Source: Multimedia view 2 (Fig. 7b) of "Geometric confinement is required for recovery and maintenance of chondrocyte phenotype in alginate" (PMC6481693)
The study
The authors seed human articular chondrocytes in alginate of the same chemistry prepared in two ways, a quiescent gel (set without shear) and a fluid gel (sheared while gelling, giving gel microparticles), and compare cell viability, shape, movement and phenotype.

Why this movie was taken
It is one of a pair used to assess how much each alginate confines the cells. From the file order this is probably the quiescent gel, but no label in the frames confirms it; it could be the fluid gel. Cells were seeded at 1 million per ml and imaged on a Cell-iQ system every 5 min, at 3 z-positions per well. Single greyscale panel, no fluorescent marker. The caption mentions coloured circles marking cell movement; none are visible in the first and last frames. The printed clock runs from 3h 49min 58s to 16h 10min 00s over 149 frames. No scale is given.

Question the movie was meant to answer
Do the chondrocytes change position within this alginate over several hours, and if so, how?

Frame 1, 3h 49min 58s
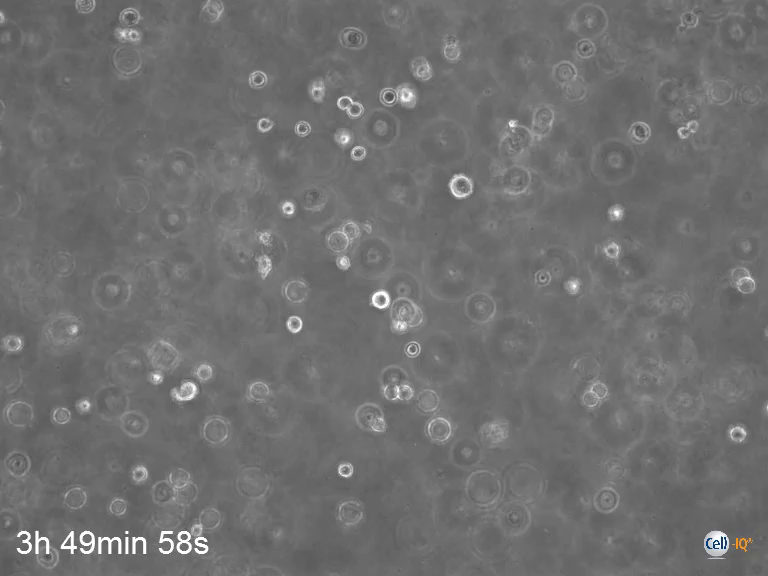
Human articular chondrocytes are suspended through the depth of an alginate hydrogel, a stand-in for the cartilage matrix that normally encloses each cell. Alginate chains are typically crosslinked by calcium into a mesh far finer than a cell, and unmodified alginate offers integrins almost nothing to grip. Chondrocytes in such gels usually stay round with a cortical actin shell, a shape that favours collagen II and aggrecan production, whereas spreading on stiff plastic drives dedifferentiation. A continuous quiescent gel should hold each cell in its own pocket; a fluid gel of packed microparticles could yield, letting cells settle, drift or meet. Which gel this is remains unconfirmed, so displacement over the coming hours is the test.

Nearly four hours into the clock, the cells are round and show no clear lamellipodia or long processes, consistent with little adhesion to the gel. They lie at many depths: some have crisp edges, while others appear only as broad defocus rings, so a change in ring size could report vertical movement. Most are single; several sit in pairs or small clusters, which could be contact, incomplete dispersal at seeding, recent division or overlap in depth. A few irregular, granular bodies are probably damaged cells or debris. One frame cannot reveal motion.

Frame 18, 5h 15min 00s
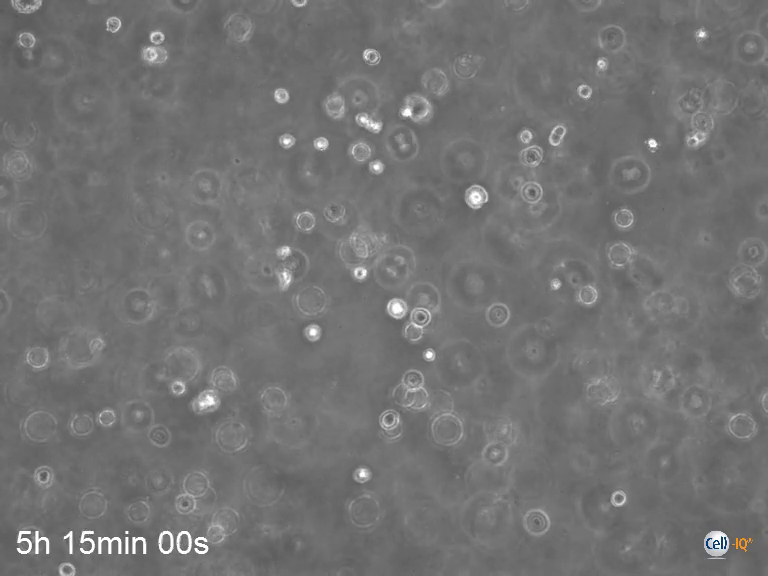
The chondrocytes are being carried by their surroundings rather than crawling. Nearly all shift the same way and largely keep their neighbours, with no visible protrusions; independent migration would scatter their paths. Movement is quickest in the first 40 minutes or so, then slows.

The shift is not uniform: cells toward the upper left travel nearly two small-cell diameters, while most at the lower right go well under one, so the population draws together by about 3% along one axis and 1.5% along the other. Simple stage drift cannot produce that convergence. The alginate is probably deforming, perhaps compacting as crosslinks settle and water is expelled, or as temperature and medium equilibrate; some stage drift may add to it.

Many cells also change focus together, some rings widening and others collapsing to bright centres, suggesting shared vertical displacement or focus drift. Something more individual happens in the last five minutes: two defocused cells, in the upper and central groups, switch from one centre to two lobes, while neighbouring rings keep single centres. That points to a change in those cells, such as elongation, blebbing or turning in their pockets; division is possible but unproven. Gel identity remains open.

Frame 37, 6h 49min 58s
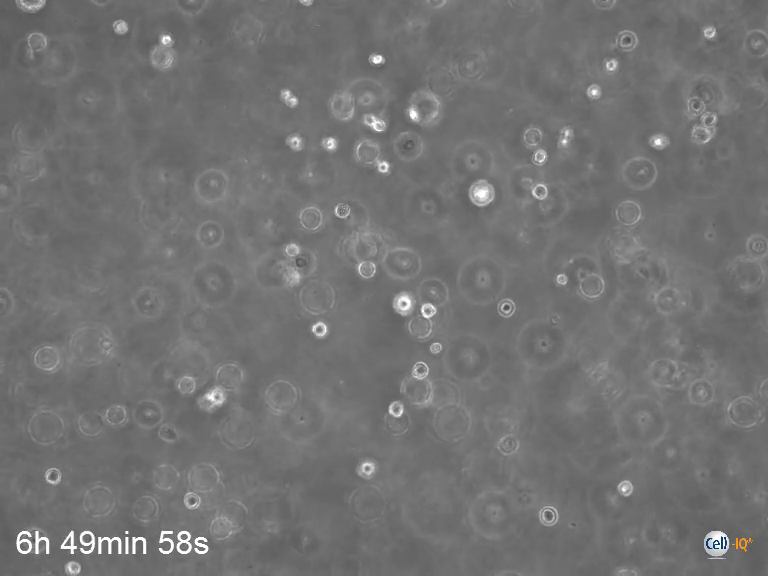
The gel is probably still deforming and carrying the chondrocytes with it, with no sign that they are crawling. They drift by about half a small-cell diameter while keeping their neighbours, and none extends a visible process. The pattern has changed: the lower-right cells, which hardly moved up or down before, now travel mostly upward, while the uppermost cells shift only sideways. The field therefore narrows by a further one to two percent along that axis, hardly changes along the other, and shears a little. Stage drift could supply the shared shift but not this gradient.

A few adjacent cells move by different amounts, probably because they lie at different depths in an unevenly deforming gel; local slippage is also possible.

Two-lobed cells are changing individually. The one in the upper group keeps its lobes until about 6h 10min, then shows a single dark centre. The one in the central group stays elongated and swings its long axis through roughly a right angle between 6h 10min and 6h 35min, as a body free to turn in its pocket might. Between 5h 35min and 5h 55min a third, compact cell becomes two touching bodies that persist: division, blebbing or separation of overlapping cells are all possible. Nothing yet shows cells migrating through the gel.

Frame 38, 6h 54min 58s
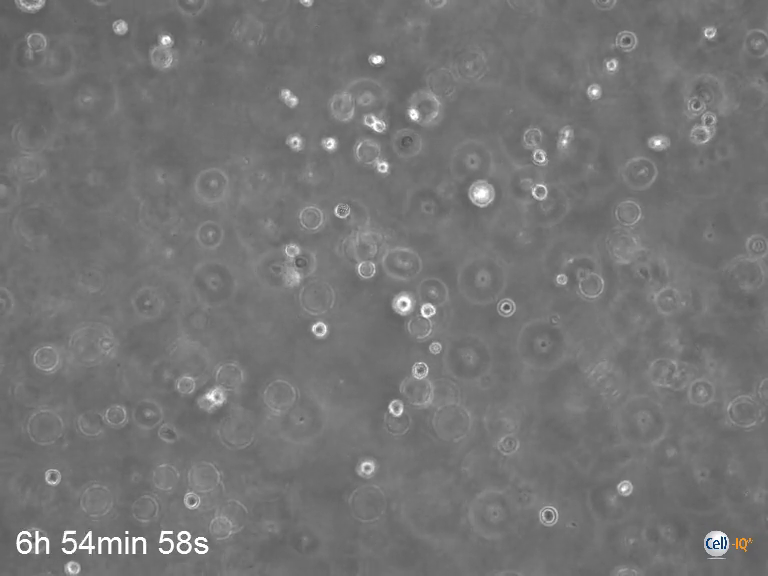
Over these five minutes the alginate holds the chondrocytes essentially still. Cells at every visible depth keep their positions and neighbours, and the shifts of a pixel or two, mostly at the lower left, are too small to count as movement. The cells remain round, with no visible processes, and the touching pairs neither separate nor merge.

This stillness is informative. Cells of this size loose in culture medium would typically sink by microns per second and leave focus within minutes, yet here the defocus rings barely change in size. The gel is therefore bearing the cells' weight, and any deformation is too slow to resolve between neighbouring frames. Slight changes in the brightness of a few cell centres are probably focus flicker. A packed fluid gel with a yield stress could also support cells at rest, so this does not identify the gel.

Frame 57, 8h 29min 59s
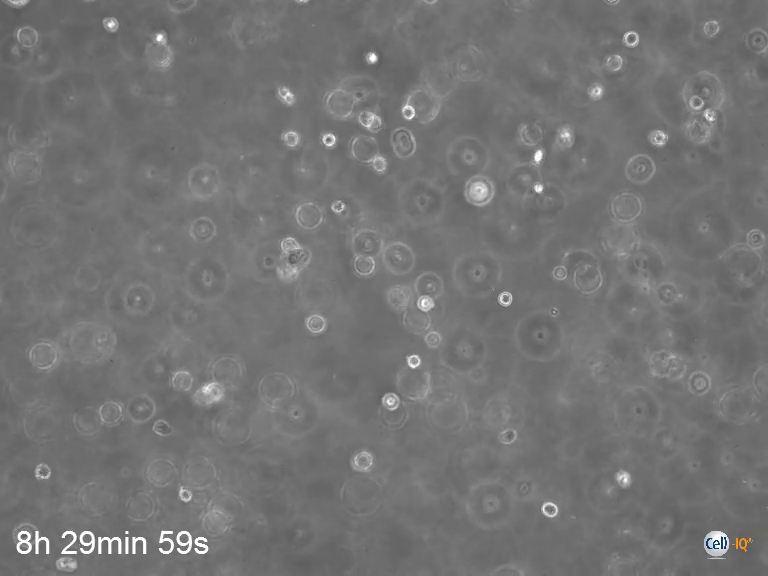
The gel still carries the chondrocytes passively, but some are now changing state where they sit. Cells along one flank drift outward by about half a small-cell diameter; those opposite move a similar distance but mostly along that flank. The field therefore widens by nearly one percent while it narrows by about one percent along the other axis. Compaction alone would not stretch one axis: slow uneven strain or relaxation, plus stage drift, fits better. No cell extends a process or migrates.

Between about 7h 50min and 8h 20min, one bright cell near the centre becomes irregular, then fades to a dim, granular body while its touching neighbour stays bright. The change belongs to that cell and not to shared focus; membrane failure or vigorous surface blebbing would both fit. Two neighbouring cells further off contract in turn, by about 7h 20min and 8h 20min, into small, intensely refractile bodies, possibly apoptotic condensation; without a viability dye, neither is proven.

The upper-group cell whose centre doubled near 5h 15min comes into view as an oval. It pinches at its waist by 8h 05min and relaxes by 8h 30min without separating, so constriction here is reversible over this time.

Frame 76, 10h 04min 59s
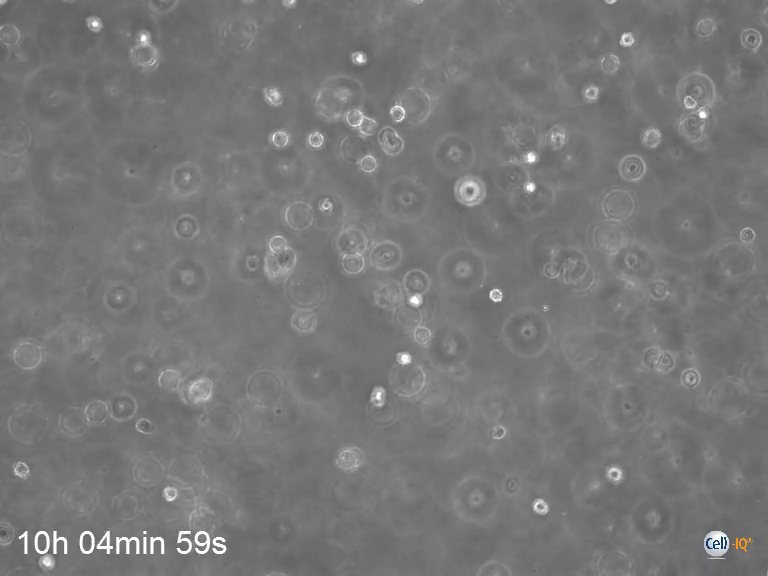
The chondrocytes are still being carried passively while the gel strains unevenly. Over 95 minutes those on the outward-moving flank shift steadily by about one small-cell diameter, those opposite by nearly two-thirds of that, and neighbours stay together with no visible processes. The field lengthens by about another percent while still narrowing slightly along the other axis. Slow gel relaxation or creep plus stage drift fits better than locomotion.

The visible activity is mostly local changes in cell shape. By 8h 45min a round, bright cell low in the central chain elongates, then keeps two bright lobes, from division or dying-cell fragmentation. The neighbour of the dimmed granular cell contracts to a small refractile body between 8h 50min and 8h 55min, fast enough to suggest abrupt condensation. Another cell broadens and turns granular, while nearby cells keep crisp rims. This favours individual condensation or swelling, possibly injury, although local focus changes could contribute.

The dimmed cell has spread into a broader, ragged body, and it and the two earlier condensed cells have not recovered; death is possible but unproven. The two-lobed oval pinches at its waist again from about 9h 20min and is still notched without separating, so division remains unproven.

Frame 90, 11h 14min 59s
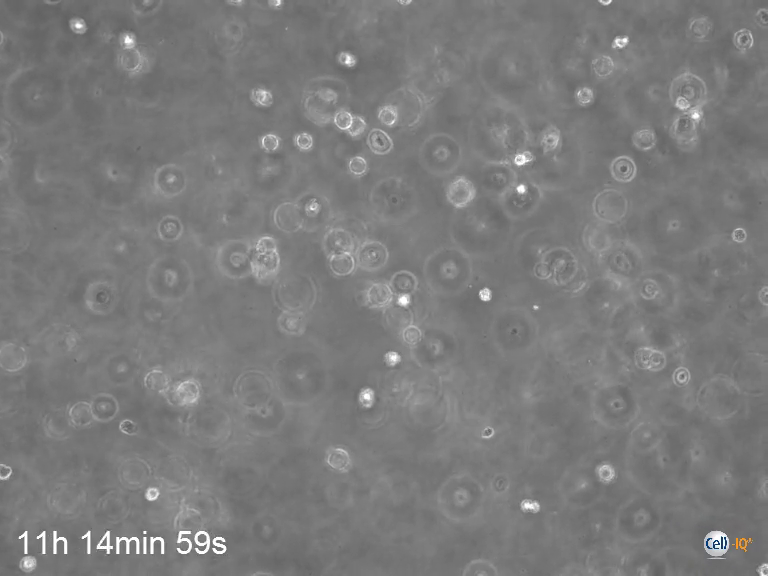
The chondrocytes still ride passively with a slowly straining gel while individual cells change in place. Over 70 minutes, cells on the outward-moving flank drift steadily by a little under one small-cell diameter and those opposite by nearly two-thirds of that, lengthening the field by roughly another percent. Neighbours stay together and no processes appear.

The sharpest change is in the large bright cell right of centre. Between 10h 30min and 10h 50min it loses its thick refractile halo, becoming a dim granular body that does not recover by 11h 15min. Nearby cells keep their rims, so the change is that cell's own; leakage of refractile cytoplasm and a surface roughened by blebs are both possible. The first cell to do this, near 8h, is by 11h 15min regaining an outline, which favours a reversible surface change for at least part of the sequence. A broad pale cell lower in the central chain loses its outline abruptly by 10h 10min, returns only as ragged arcs, then goes, perhaps by lysis.

Several small refractile cells become lobed and stay so, probably by blebbing or fragmentation, though division is possible. The two-lobed oval relaxes its notch between 10h 35min and 10h 50min and has a single elongated centre inside an intact rim, weakening the case for division there.

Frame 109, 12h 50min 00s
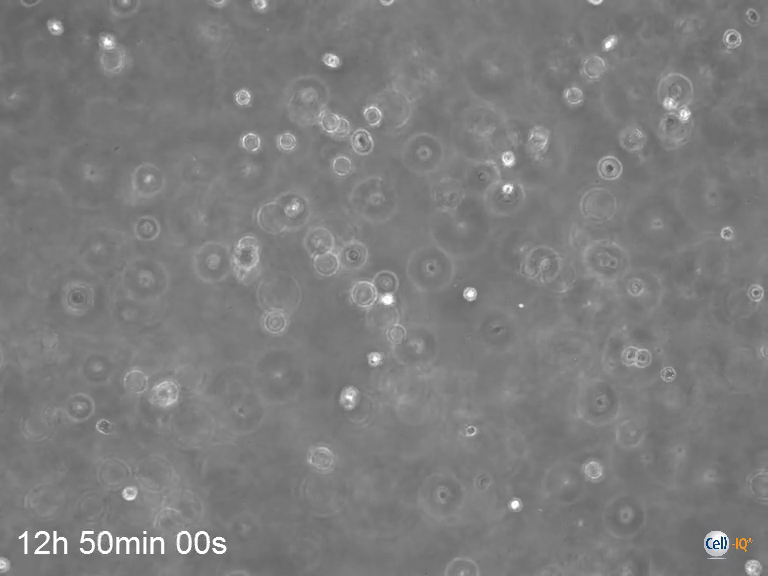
The gel still stretches slowly and carries the chondrocytes passively. Over 95 minutes, cells on the outward-moving flank shift steadily by about one and a quarter small-cell diameters and those opposite by nearly two-thirds of that, lengthening the field by a little over one percent. Neighbours keep their order and no processes appear.

The large granular cell right of centre fades further, becoming a faint ghost by 12h 50min while nearby rings persist. Loss of contents would fit, but so would a rough, blebbing surface that scatters its outline, perhaps with local defocus.

Not every irregular cell is dying. The granular cell in the central chain regains a smooth rim by about 11h 50min, and a second, beside it, by 12h 20min to 12h 35min; both rims are wider than before and enclose a pale, weakly refractile interior, so the edge recovers but the earlier brightness does not. Two small cells in the upper group round up into crisp-rimmed bodies between about 11h 30min and 12h 20min. One is the cell that had split into two touching lobes before 6h: its lobes have merged into one round body, which favours blebbing or a regressed division over completed division. At least two other lobed refractile cells become compact again, so lobes too can be reversible.

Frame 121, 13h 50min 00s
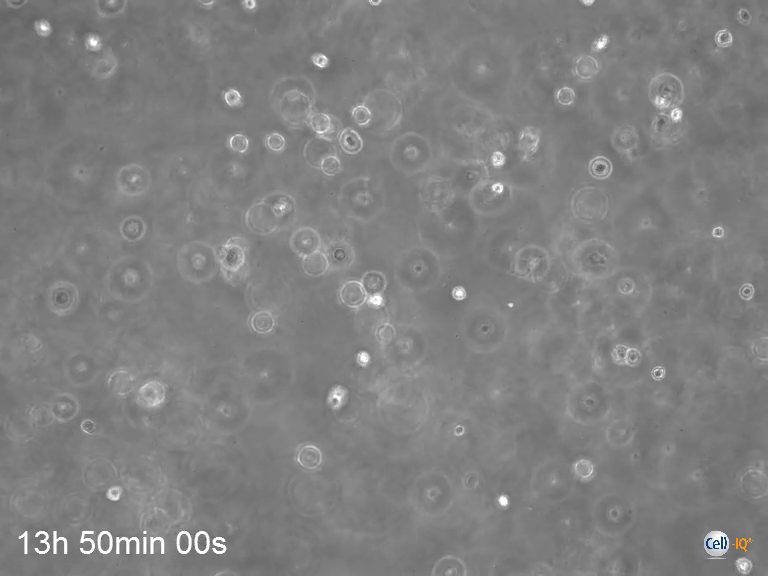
The gel's uneven stretch continues and still carries the chondrocytes without any sign of crawling. In this hour, cells on the outward-moving flank drift nearly one small-cell diameter and those opposite about two-thirds of that. The field lengthens by under one percent with no burst of motion, while neighbours keep their order and no processes appear. Creep of the gel plus stage drift still fits best.

Individual cells keep changing in place. In the uppermost touching pair, the larger partner loses its rim after 13h 30min and becomes dim and granular while its bright neighbour persists. Its rim had already faded and returned more than once since 10h 45min, so recurrent blebbing or a wavering focus is likelier than a single membrane failure. Beside a small round cell in the upper central group, a broad, thin-rimmed outline returns around 13h 20min to 13h 30min. A pale neighbour held that place from about 6h 30min and has faded and reappeared since, so this is an existing cell and not a new bleb.

The two-lobed oval steepens its long axis by 13h 35min, then tips back, with no sign of splitting; it seems able to turn in its pocket. Two cells lower down gain cleaner rims while a large faint ring nearby fades, which slight vertical displacement or focus drift could explain.

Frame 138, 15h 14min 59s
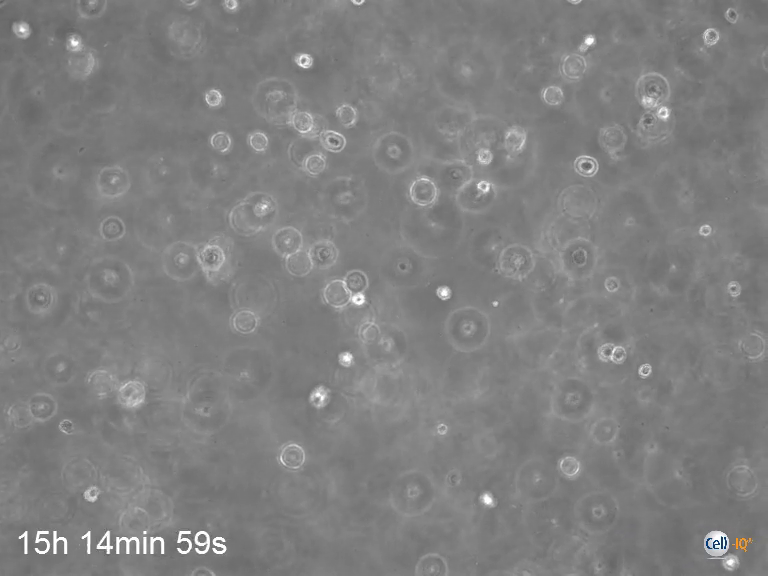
The gel keeps creeping and carries the chondrocytes with it. Over 85 minutes, cells on the outward-moving flank drift steadily by a little over one small-cell diameter and those opposite by about 70% of that, adding roughly another percent of stretch. Neighbours keep their order, and no cell extends a process.

The clearest change is the faint, granular cell right of centre, which brightens from about 14h 20min and has a smooth, crisp rim by 14h 45min, while moving only with its neighbours. Retraction of surface blebs as the actin cortex recovers would fit, although a small vertical shift could also contribute. Its interior stays pale, so a swollen cell with a smoothed surface remains possible. Either way, this further weakens granularity and dimming as evidence of death.

The two-lobed oval lays its long axis over, by 14h 05min lying most of a right angle from its 13h 35min position, while its neighbours hardly turn. That suggests a cell loosely seated in its pocket and not bonded to the gel, though reshaping could mimic rotation. A bright cell near the upper right puts out a small round body within five minutes about 14h 20min, probably a bleb. One rightward cell becomes oval, but neither it nor the two-lobed oval separates, so division remains unproven.

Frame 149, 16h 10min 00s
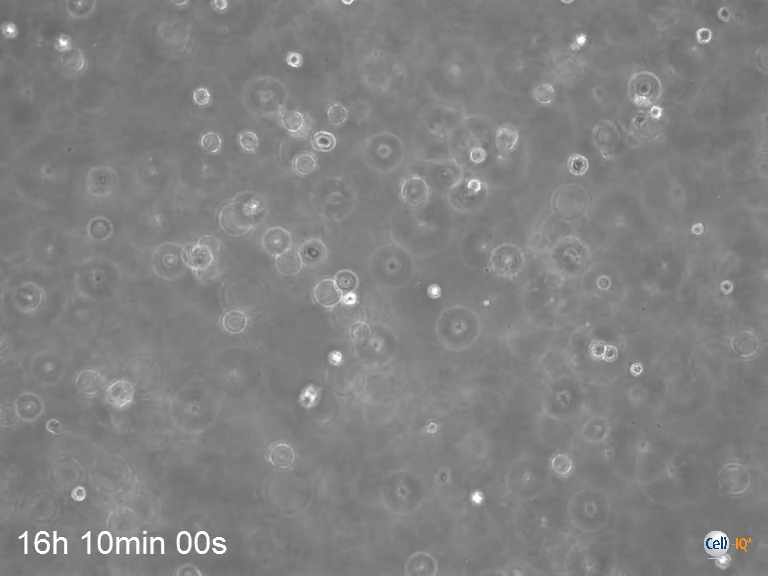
The gel is still creeping and carries the chondrocytes through the last frame. Over 55 minutes, cells on the outward-moving flank drift by roughly two-thirds of a small-cell diameter and those opposite by about 70% as far, adding about half a percent of stretch. Touching groups stay together, and no process appears.

The sharpest event is the disintegration of a pale, smooth-rimmed cell beneath the bright lobed one near the upper right. Its ring had been steady for over two hours; it turns ragged at 15h 40min and by 15h 50min is a diffuse granular smear that does not recover, while adjacent cells stay crisp. Lysis would fit, but other cells here have regained rims after similar states.

The rightward oval cell loses its smooth double rim after about 15h 40min, pinches at 15h 50min, then ends compact and granular without splitting, so surface blebbing or early injury fits better than division. A ragged cell low on the outward flank becomes round and crisp by about 15h 35min and holds that shape, probably by retracting blebs.

The chondrocytes therefore do change position, but visibly by collective transport, not migration. Cohesive confinement suits a quiescent gel, yet an undisturbed fluid gel could do the same; its identity remains unproven.

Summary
Alginate encloses each chondrocyte and probably offers its integrins little to grip; the bare polymer has no mammalian receptor (PMC4971458). The cells stay suspended and mostly round, without visible processes, and move as their surroundings move. From 3h 50min to 6h 55min nearly all shift together, unevenly, and the population draws together by about 5% along one axis and under 2% along the other. The shared drift then reverses. One axis lengthens by about 6% through 16h 10min while the other goes on narrowing ever more slowly. The leading flank travels about 1.6 times as far as the opposite one, at a steady pace near one small-cell diameter every 75 to 85 minutes from about 11h. Slow gel strain plus stage drift explains this best.

Individual cells change in place. The bright central-chain cell that turned granular by 8h 20min has a smooth rim again by 11h 50min. The large cell right of centre, granular by 10h 50min and ghostlike at 12h 50min, regains a crisp rim by 14h 45min. Neither regains its bright refractile body, so recovery and swelling injury both remain possible. Other cells condense abruptly, and one pale cell breaks up after 15h 35min. No death or division is proven.

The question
Yes, the chondrocytes change position, but visibly by collective transport and not crawling. Comparing 3h 50min with 6h 55min shows the first drift and convergence; comparing 6h 55min, 10h 05min and 16h 10min shows the reversal and one-axis stretch, with neighbours keeping their order. The near-stillness between 6h 50min and 6h 55min argues against free sinking.

The movie answers whether they move clearly, but how only partly. Vertical displacement is confounded with focus, and small active movements could be hidden. In the companion movie, cells lie in a mottled background, as packed gel particles might give. They too move as a block, over twice as far in the first 85 minutes, and keep drifting the other way when these cells reverse. If both were filmed in one run, shared stage drift cannot explain the later motion here. The smoother background here suggests the quiescent gel, but that is not proven, and collective drift alone does not separate the two gels.

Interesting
1. At least three cells pass from bright and compact, through granular, to a wider, pale, smooth rim, at different times. This could be blebbing with recovery of the actin cortex, or swelling injury ending in a smooth balloon; focus shift may contribute. I am fairly sure of the sequence, unsure of the cause. Test with z-stacks, a cortical actin reporter and a membrane-exclusion dye.

2. The population's strain reverses from convergence to stretch along one axis only; the other axis narrows throughout. Simple compaction or uniform swelling is therefore unlikely. A gel edge pulling free, uneven calcium exchange, temperature equilibration or relaxation might drive it. I am confident of the pattern, not its cause. Embed beads, add a fixed stage reference and vary medium calcium.

3. Three cells turn from one body to two lobes between 5h 10min and 5h 55min, and none finishes dividing. One has become a single round cell by about 12h 15min; one swings its long axis and rounds up by 8h 45min; the upper-group oval pinches and relaxes twice, then turns most of a right angle between 13h 35min and 14h 05min. Blebbing, doublets or regressed divisions could explain this; squeezed HeLa cells show delayed mitosis and sometimes re-fuse after dividing (PMC3382600). The turning suggests cells unattached to their pockets, though reshaping could mimic it. Confidence is moderate for the shapes, low for division. Follow a live DNA dye and a membrane label in three dimensions.

